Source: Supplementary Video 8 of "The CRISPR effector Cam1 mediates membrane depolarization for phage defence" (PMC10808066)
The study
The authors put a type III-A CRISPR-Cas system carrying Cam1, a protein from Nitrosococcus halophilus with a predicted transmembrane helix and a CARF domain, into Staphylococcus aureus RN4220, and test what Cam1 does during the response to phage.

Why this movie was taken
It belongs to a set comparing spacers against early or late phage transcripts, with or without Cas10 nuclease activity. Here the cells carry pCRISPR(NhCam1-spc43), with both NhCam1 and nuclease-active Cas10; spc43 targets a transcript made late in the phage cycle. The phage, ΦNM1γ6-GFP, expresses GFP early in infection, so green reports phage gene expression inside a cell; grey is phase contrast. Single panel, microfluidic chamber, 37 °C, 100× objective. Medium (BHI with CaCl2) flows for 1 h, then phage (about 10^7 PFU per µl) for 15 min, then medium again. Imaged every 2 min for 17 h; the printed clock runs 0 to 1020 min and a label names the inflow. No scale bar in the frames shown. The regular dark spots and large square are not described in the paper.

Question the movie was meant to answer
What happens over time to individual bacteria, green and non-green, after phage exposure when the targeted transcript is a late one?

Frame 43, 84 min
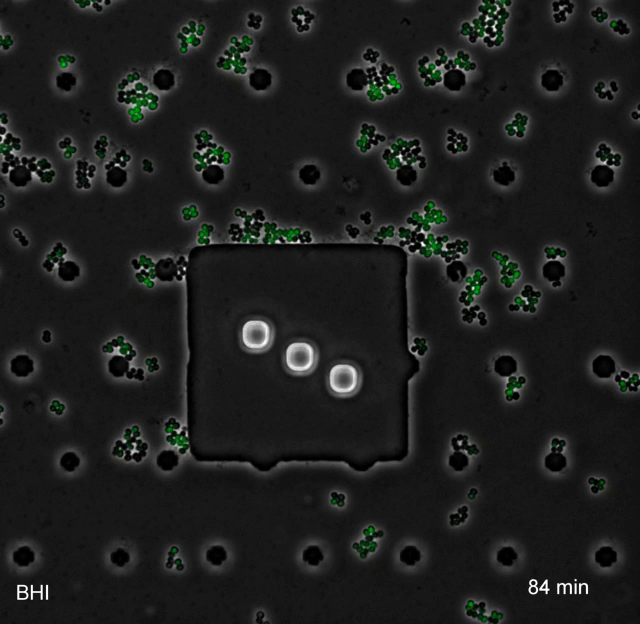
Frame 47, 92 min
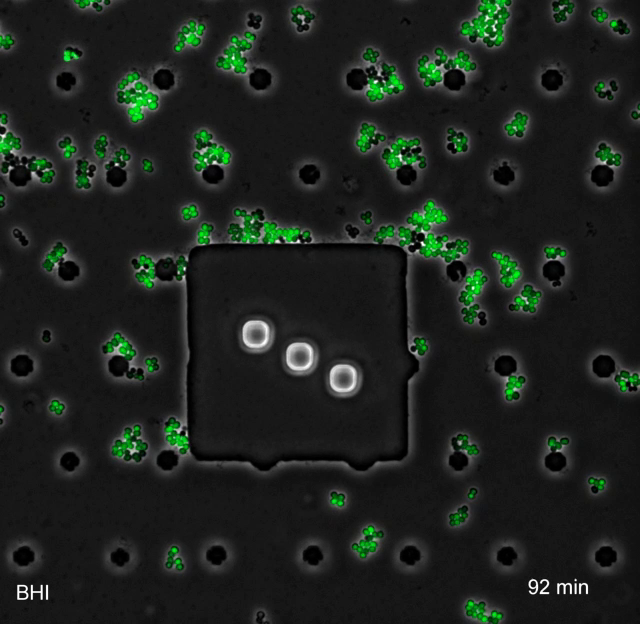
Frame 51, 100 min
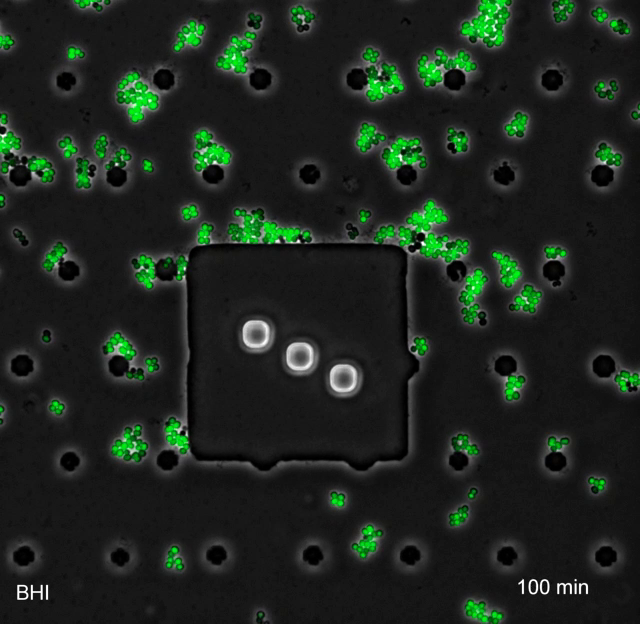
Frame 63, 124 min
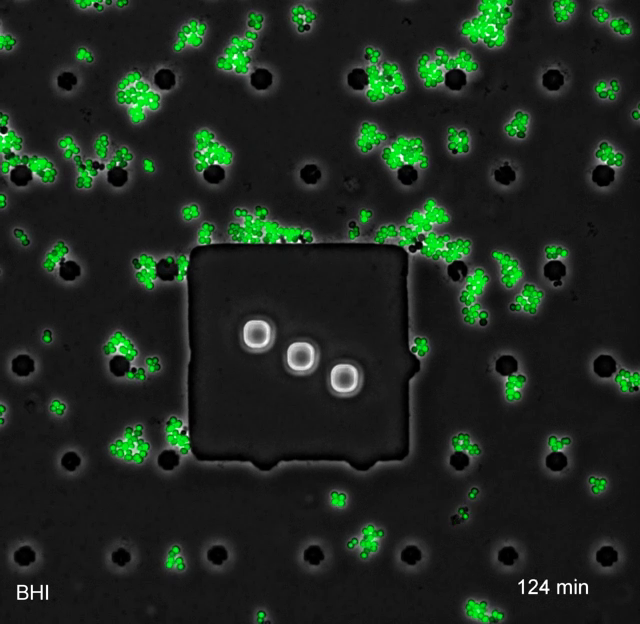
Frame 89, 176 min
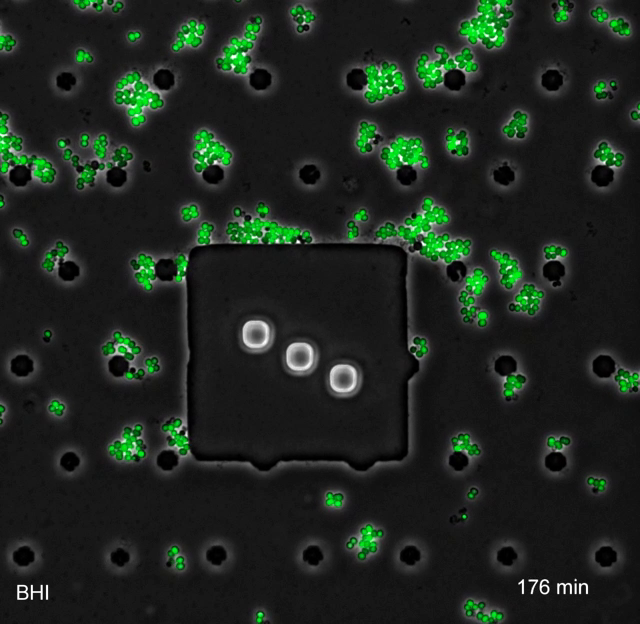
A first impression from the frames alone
The GFP-negative founder of the survivor colony apparently pauses for over two hours before growing. Seen: phage inflow ended by 76 min, yet the founder first becomes two cells by about 206 min and four by about 270 min. Many cells divided about once per 36 min before phage, so an untouched cell should have divided about three times in that gap. Inference: the founder may not be a simple escapee. It may have been infected and cleared phage before GFP appeared, paused under a brief Cam1 or Cas10 response, or been a slow-growing persister that phage could not use. This separates 'never infected' from 'infected, then recovered without GFP', which the GFP readout merges. Alternatives are arrival by flow after 76 min or hidden, shed daughters.

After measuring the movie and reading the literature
One survivor founder was idle before phage arrived
The colony that outlives the phage comes from at least two non-green cells, and one of the two was already neither dividing nor enlarging before phage came, so phage did not start its long wait, although whether phage prolonged it, or whether being idle helped it survive, is untested.

Three tests this finding needs could not be run: an unexposed control, a label for phage entry, and raw GFP below the display threshold. So the cause of the delay stays open; what follows is mainly what was seen.

The first reader saw one non-green founder wait more than two hours after phage. The colony in fact comes from at least two dark cells between the left supports. Founder A can be resolved only from 128 min, when an adjoining green signal disappears. It divides near 210 min and is four cells near 260 min, as reported. It was not inert: from 136 to 208 min its area grew from 35 to 47 px2, a volume doubling of about 100 min. Founder B, with a smaller partner, is in place from the first frame. Neither divides before phage, while cells in the same clump do. B's area is flat at about 40 px2 from 38 to 100 min in 32 of 32 frames, of which 22 min precede phage at 60 min; earlier segmentation was unstable. B later enlarges to about 90 px2 undivided, and divides after about 296 min.

So for 1 of 2 founders phage did not start the pause, though it may have prolonged it. Five clumps doubled their area in 56-130 min early on, consistent with a culture leaving lag, as the diluted overnight cultures in the Methods suggest. Late-waking dark pairs were seen at 2 of 5 usable sites in two spc14 movies, both phage-exposed.

Several results go against a simple dormancy story. Founder A sits in a strand that was dividing before phage. B's idle partner stayed dark until about 144 min and then turned green, after nearby cells were lost; second-round or delayed infection are both possible. Nine of nine other dark sites did not visibly regrow, and several lay in clumps that had divided.

Infection cleared without visible GFP remains possible, mostly for A. Nothing measured supports it, and the target lies downstream of gfp. In the sister Csm6 system recovering infected cells restart about two hours late, but they had been green.

The paper already says non-green, presumably uninfected cells slowly resumed growth here. It does not, in the parts read, trace founders before phage. Slow growers surviving phage alone are known in E. coli. What is left is a modest caution: check growth before phage before calling a delay a response.

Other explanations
1. Infected, cleared before visible GFP, transient Cam1 or Cas10 arrest (about 25% for A, 10% for B, as start or prolongation). For: Cas10 active; infected Csm6 cells restart about two hours late; A's early signal is unresolved and weak GFP would be hidden. Against: gfp lies upstream of gp43, so GFP should come first; the regrowing Csm6 cells had been green; B was idle before phage.
2. Idleness itself protected B (about 20%). For: 1 idle founder survived dark. Against: its idle partner became green; 0 of 9 dark sites regrew and several lay in clumps that had divided.
3. Arrival by flow: excluded for B (present from frame 1); unlikely for A, which lies in a followed clump.
4. Dividing with daughters shed: excluded for B by eye and by its enlargement; not supported for A after 128 min, untestable before.
5. Receptor or pCRISPR mutant: not testable; does not by itself explain idling.
6. Phototoxicity, debris or crowding: not testable.

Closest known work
Nearest: PMC10808066 (source, opened): same survivors, called presumably uninfected cells that slowly resume growth. Left as new: only that one of two founders was idle before phage and enlarged before dividing.
PMC11708336 (opened): sister Csm6 system in S. aureus with GFP phage; non-fluorescent cells take over, sorted green cells regrow in about 44% of wells, about two hours late. Differs in effector, and its delayed cells had been green.
PMC10491631 (opened): single E. coli with T4; slow-growing bacteria survive in isolation, some without doubling. Same idea; differs in host, phage and absence of CRISPR.
PMC10761892 (not opened; abstract opening): phages suspend replication in dormant cells until they wake.
PMC12409350 (not opened; abstract opening): growth delays despite CRISPR protection.

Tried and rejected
First tracking of B used a wrong start and followed its partner after frame 52 (rows 'B1'); used only as partner data. A second run merged B with the clump at 102-126 min and gave meaningless doubling estimates (-14, -3169 min); replaced by a check, which filters merges. Strand segmentation leaked before frame 20, so visual counts and isolated clumps were used. Colony area from texture was too noisy. One of six sites in the other movies was off target. A losing its own GFP was rejected: signal and area drop within 2-4 min, too fast for dilution. Nine dark sites were sampled, not an exhaustive count.

